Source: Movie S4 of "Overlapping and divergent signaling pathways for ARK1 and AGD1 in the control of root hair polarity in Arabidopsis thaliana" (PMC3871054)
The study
Root hairs are tubular extensions of root epidermal cells. The authors study two proteins, the kinesin ARK1 and the ARF-GAP AGD1, by comparing single and double mutants and by filming fluorescent markers in living root hairs of seedlings.

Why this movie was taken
It is the wild-type reference (Col-0 background, no mutation in ARK1 or AGD1) for the ROP2 marker, to be compared with the ark1 mutant. The plant expresses EYFP fused to ROP2, a small GTPase of the Rho of Plants family; the greyscale signal shows where the fusion protein is and how much of it there is. Single panel, one root hair, spinning-disc confocal, 63x water-immersion objective. Each frame is described as a projection of optical sections taken 1 µm apart. The printed clock (h:min:s) runs from 0 to about 52 min over 53 frames, about 1 min apart; the caption gives a total of 1 h. No scale bar is visible in the frames.

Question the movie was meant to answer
Where is EYFP-ROP2 in a wild-type root hair, and how do its distribution and the shape of the cell behave over time?

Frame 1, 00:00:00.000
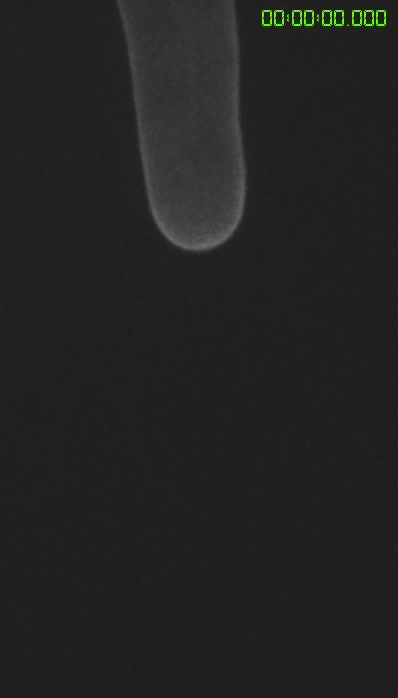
The cell is a single root hair, the tubular outgrowth of an Arabidopsis root epidermal cell, which lengthens by adding wall and membrane almost entirely at its dome. Turgor supplies the force, and the site of secretion decides where the wall yields. From other work, ROP2 helps mark that site: in its GTP-bound state it acts at the plasma membrane, promoting fine F-actin, vesicle delivery and, through the NADPH oxidase RHD2/RBOHC, the reactive oxygen and calcium signals that feed back on growth. GEFs activate it, GAPs switch it off, and GDIs can withdraw it into the cytosol. This wild-type cell sets the baseline for asking whether losing the kinesin ARK1 disturbs the ROP2 domain or the direction of growth.

At the start, EYFP-ROP2 outlines the whole visible cell edge and is strongest around the apical dome, with weaker signal down the shank and a diffuse pool inside. The cell is therefore already polarized, with a smooth, single tip. The edge signal fits plasma membrane, though thin peripheral cytoplasm could contribute. The fusion reports total ROP2, not its active fraction, and one frame cannot show growth; the apical enrichment only suggests that the tip is growing.

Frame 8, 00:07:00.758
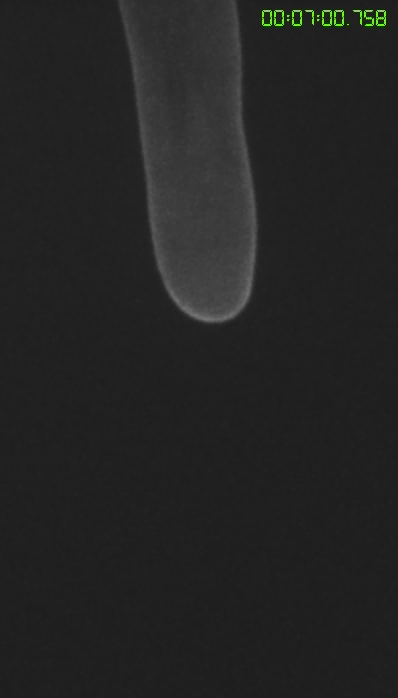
The root hair is elongating by tip growth, and the ROP2 domain travels with the dome. In seven minutes the tip advances by roughly two-thirds of the cell's diameter, in similar steps each minute, while the older shank keeps its width and its shallow bend stays almost in place. That pattern confirms the earlier suggestion of growth and fits new surface being added at the apex rather than stretching along the tube.

EYFP-ROP2 stays strongest at the advancing apex. Membrane left behind becomes flank with weaker signal, so the cap must be continually renewed, probably by local recruitment and vesicle delivery balanced by removal through endocytosis or GDI extraction; the movie cannot separate these. By the end the dome is slightly lopsided, its apex displaced toward one flank, hinting at a small change of heading. A faint darker zone in the shank is probably vacuole, which excludes cytosolic ROP2.

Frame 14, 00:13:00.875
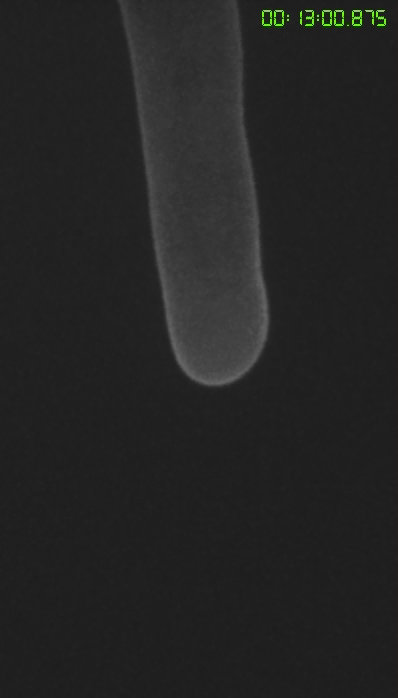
The root hair keeps elongating at a nearly steady pace, adding just under 0.6 cell diameters in six minutes, but its direction is being adjusted. The dome first expands more on the flank toward which its apex was displaced. A rounded shoulder appears there around 9 to 10 minutes and becomes clearer, leaving a shallow notch in the shank that stays put as the tip moves on. From about 11 minutes expansion shifts to the other side, and by the end the apex lies slightly toward it, so the earlier lopsidedness did not become a sustained turn.

The hair still has one tip, and EYFP-ROP2 remains one continuous apical cap with no second focus. The cap does not stay even, though: from about 9 minutes it is some 10 to 20% brighter on the flank away from the shoulder, over the same minutes in which growth moves to that side. Probably the zone of secretion and wall yielding wanders within the cap together with ROP2, and stiffening flank wall preserves each deviation. At one frame a minute it is unclear which moves first, and unequal wall stiffness could produce the same shape. The diffuse internal signal is stronger just behind the dome than in the shank, consistent with a cytoplasm-rich tip advancing ahead of the vacuole.

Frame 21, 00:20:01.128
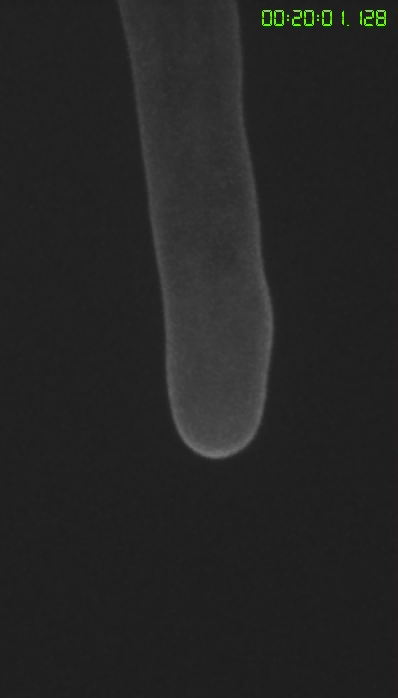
The root hair completes its course correction and keeps growing from a single tip, advancing about two-thirds of a cell diameter in seven minutes, close to its earlier pace. Growth shifts away from the shoulder: by 14 to 16 minutes the dome fills out on the opposite side, leaving a shallow concavity in that flank. The newest segment then heads up to about 10 degrees away from the older shank axis and is slightly narrower than the shoulder. The shoulder itself stays in place as the tip leaves it behind, as expected if flank wall has stiffened and stopped yielding.

EYFP-ROP2 stays concentrated at the moving apex, while its signal at the shoulder membrane weakens to flank levels. The cap's bias toward the side that fills out is still present at 14 minutes and is gone by about 17 minutes, as the dome becomes symmetric again. Marker and growth therefore shift together through this correction, which fits ROP2 helping to steer growth; the one-minute interval cannot establish that ROP2 leads. Probably feedback between ROP2, secretion and wall yielding recentres the growth site without splitting it.

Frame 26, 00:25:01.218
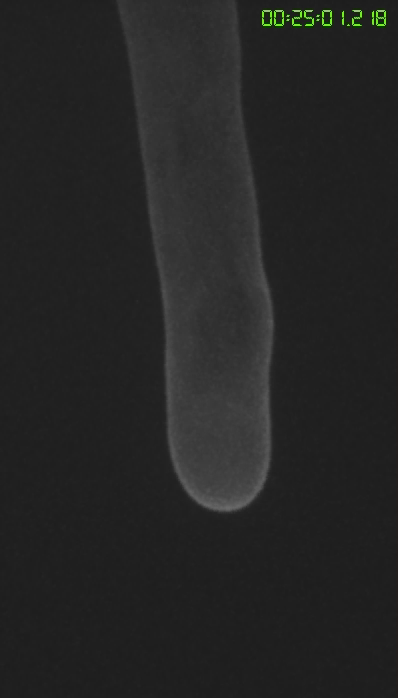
The root hair keeps growing from its single tip, adding about half a cell diameter in five minutes, so its pace is essentially unchanged while its heading swings back. From about 22 minutes the dome fills out again on the shoulder side, leaving a shallow waist between the old shoulder and the new flank. The newest growth runs nearly parallel to the older shank, so the previous deviation of up to 10 degrees was temporary. Alternating corrections like these suggest a growth site that wanders around the cell axis and is pulled back, perhaps with slight overshoot.

EYFP-ROP2 remains one apical cap throughout. Its brightness varies slightly between frames, with no clear shift in the cap before the dome turns, so this correction does not show ROP2 leading.

In the last minute a darker zone appears at and just beyond the shoulder, leaving about 1.3 diameters of brighter cytoplasm behind the tip. It is probably a vacuole lobe, and its sudden arrival suggests mobile lobes and cytoplasmic streaming as well as slow advance behind the growing tip.

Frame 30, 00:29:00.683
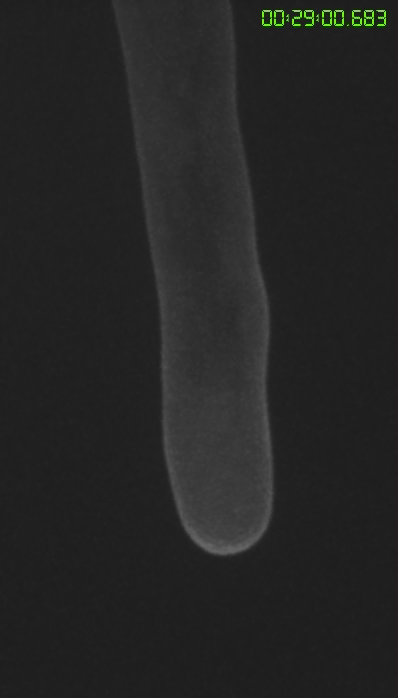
The root hair keeps elongating at its established pace, adding about 0.4 cell diameters in four minutes, while the side-to-side bias of expansion persists. New wall fills out on the shoulder side, deepening the waist below the old shoulder. The opposite flank now slopes in toward the apex, so the dome is lopsided and slightly narrower. Probably the yielding zone has shifted off the cell axis, leaving that flank to stiffen before reaching full width; a local difference in wall stiffness could do the same. The change in heading remains only a few degrees, and the older shank keeps its form.

EYFP-ROP2 remains a single cap centred near the displaced apex, so marker and growth site travel together, with no consistent shift toward the expanding flank that would establish ROP2 as the leader. At 28 to 29 minutes cap, cytoplasm and old shank all dim by roughly a tenth while the whole hair begins to slide slightly sideways, so a change of focus is more likely than ROP2 leaving the tip.

The darker, probably vacuolar zone extends just beyond the shoulder with a changing outline, still leaving more than one diameter of brighter cytoplasm behind the tip.

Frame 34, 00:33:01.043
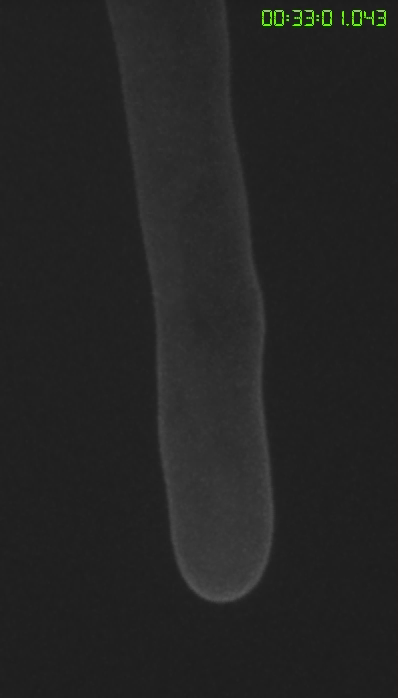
The root hair elongates at its earlier pace or slightly faster, adding just over 0.4 cell diameters in even steps over four minutes, and its dome regains symmetry. The flank opposite the shoulder, which had been sloping inward, now runs nearly parallel to the growth axis near the tip, leaving a shallow inward step behind it. The apex is almost centred again on a slightly narrower tube. Probably the yielding zone has settled onto a new axis, displaced a little toward the shoulder side, while stiffened wall records the earlier bias.

EYFP-ROP2 still forms one apical cap, but the dimming deepens, mostly between 30 and 32 minutes: the cap loses almost a third of its signal, and cytoplasm and old shank fade with it while elongation does not slow. Over this short period, growth rate therefore does not follow total ROP2 brightness. The loss is too abrupt for steady bleaching alone, and the hair is still sliding sideways, so a focus shift is the likeliest cause; some real loss from the membrane cannot be excluded, and the active fraction remains unseen.

A dark, probably vacuolar lobe reaches to just over one diameter behind the tip at 30 minutes and is gone a minute later, supporting mobile lobes over steady vacuole advance.

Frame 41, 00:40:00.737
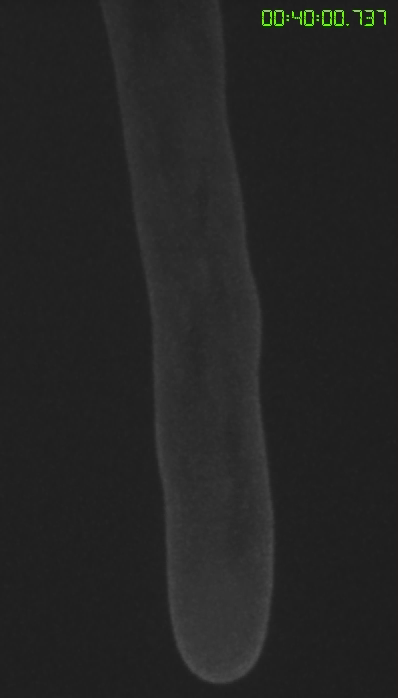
The root hair keeps elongating at an even pace, adding about 0.7 cell diameters in seven minutes, and its heading swings gently away from the shoulder side. The flank on that side reaches its widest point and then curves back toward the axis, while the opposite flank grows straight below the inward step. The newest tube runs a few degrees off the older shank and regains nearly full width, so the narrowing was transient. This fits a yielding zone that wanders within limits and recentres, with older flank features left in place.

EYFP-ROP2 remains a single apical cap, varying slightly between frames without leading the turn. Cap and cytoplasm stay faint but fade only slowly now, by about a tenth, so the earlier abrupt drop has levelled off. A step followed by a near-plateau fits a change of focus, with some bleaching, better than progressive loss of ROP2 from the membrane; growth is unaffected.

Dark lobes come within about one diameter of the tip, retreat and return. Lengthwise dark streaks in the shank are probably vacuole lobes between cytoplasmic strands.

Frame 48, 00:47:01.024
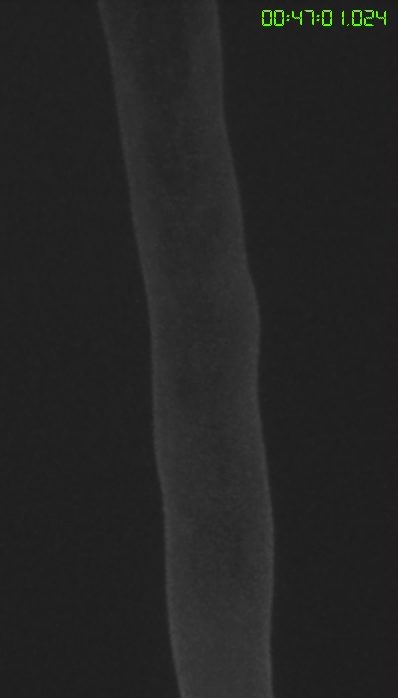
The root hair carries its growing tip out of view, so the ROP2 cap can no longer be followed. The dome advances until about 42 minutes, with EYFP-ROP2 still enriched at its apex, and then crosses the edge of the field. Growth must continue for a time, because the tube at that edge widens from a truncated dome to nearly nine-tenths of the shank diameter by 47 minutes. The tube is slightly narrower there than earlier segments were at the same age, so the dome may have narrowed or slowed; the tip's later speed and shape cannot be measured.

The newest visible wall records another small correction: the shoulder-side flank turns slightly outward below a shallow dip, while the opposite flank slopes inward. The yielding zone probably swung back toward the shoulder side, continuing the earlier alternation.

Behind it, the shoulder and waist keep their form, and the shank shows only weak edge signal, with no new ROP2 patch or bulge. Shifting dark lobes, probably vacuole, reach the segment that was just behind the dome at 40 minutes, with brighter cytoplasm still ahead of them.

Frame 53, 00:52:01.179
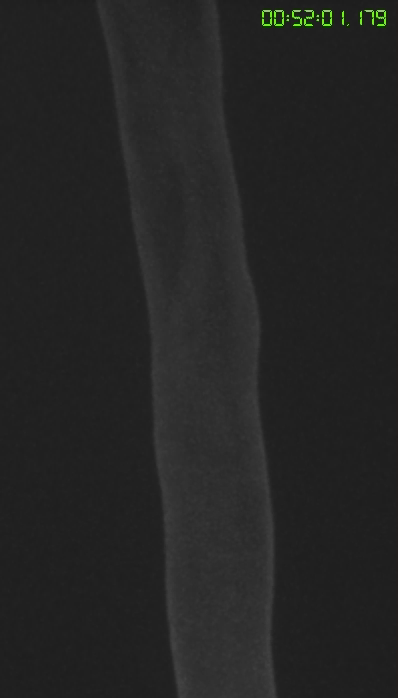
The root hair keeps the shape it has already built, while the young tube where it leaves view still widens slightly, by about 6% in five minutes. It ends some 7 to 8% narrower than the older shank, although earlier segments had nearly filled out by this age. This probably reflects the last yielding of young wall behind a slightly narrower dome; slower growth is also possible, and the tip's pace and its ROP2 cap remain unknown.

Shoulder, waist and older shank hold their form, as expected of stiffened wall. EYFP-ROP2 stays weak and continuous along these flanks, with no new patch or bulge, so no second growth site appears in the visible shank. A long dark lobe, probably vacuole, extends past the shoulder at 50 minutes and is largely gone two minutes later, again showing reversible movement.

Across the movie, this wild-type hair kept one ROP2-rich tip for as long as it was visible. Its slightly wavy wall records small, corrected deviations in heading, a single-cell baseline for judging *ark1*.

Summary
The root hair grows by tip growth: turgor drives expansion where secretion keeps the apical wall yielding, while older wall behind it stiffens. From other work, ROP2 helps define this site through actin, reactive oxygen and calcium (PMC2031828). From 0 to 40 min, the tip advanced by about 3.9 cell diameters at a nearly steady 0.1 diameter per minute, perhaps a tenth faster after 29 min. EYFP-ROP2 stayed enriched at the moving dome and weaker along the flanks left behind.

The heading wandered by up to about 10 degrees but recovered. A shoulder formed at 9–10 min, the opposite side filled out at 14–16 min, and growth returned toward the shoulder side from about 22 min. The dome recentred by 33 min, then turned gently away by 40 min. During the first correction the cap was also brighter on the side that grew. Cap, cytoplasm and shank all dimmed from about 28 min, mostly by 32 min, without slower elongation. The tip left view after about 42 min; the tube at the edge of view widened until 52 min, staying slightly narrow, with no second outgrowth in the visible shank.

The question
The movie answers the descriptive question clearly until about 42 min, and only partly after that. EYFP-ROP2 lies along the cell edge, probably mainly at the plasma membrane, with a diffuse internal pool and one apical maximum. The frames at 0, 13 and 29 min show that cap moving with the dome; at 40 min it is fainter but still apical. The cell remains a single, nearly straight tube with slight waves, most visible at 29, 40 and 52 min.

The movie does not show active ROP2, whether ROP2 leads turning, or the tip's final behaviour. One cell also cannot establish wild-type variation or the effect of losing ARK1.

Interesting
Small deviations in heading repeatedly reverse, and between 9 and 17 min the ROP2 cap leans to the same side as growth, 10–20% brighter there. This could reflect feedback that recentres a wandering growth site, or a cap that simply follows uneven wall yielding. I am confident of the shape changes and of the lean in the first correction, much less of it in later ones, and not of a regular rhythm. Tracking tip curvature and cap position in many hairs, with frames every few seconds and a wall stain, would test which changes first.

Elongation continues while total EYFP-ROP2 signal falls: from about 28 to 32 min the cap loses about a third and cytoplasm and old shank about a quarter, as the whole hair slides sideways. A focus shift is the likeliest cause, with some bleaching; the matching *ark1* movie also ends at about half its starting brightness. Growth needing only a small active pool remains possible. In other wild-type hairs, membrane-to-cytosol ROP2 varied by only about 2% over three minutes (PMC3792037), so that ratio is a better readout than raw brightness. An active-ROP biosensor with a reference membrane marker would help.

Dark, probably vacuolar lobes advance and retreat while brighter cytoplasm persists for about one diameter behind the visible tip. The study's tonoplast movie of another wild-type hair supports this identity: its large vacuole stops short of the apex and changes outline within seconds. Actin probably keeps the vacuole back, since low-dose latrunculin B lets vacuoles enter the apex as growth stops (PMC3792037). Imaging ROP2 and a tonoplast marker in the same hair would show whether the lobes' reach affects the cap.

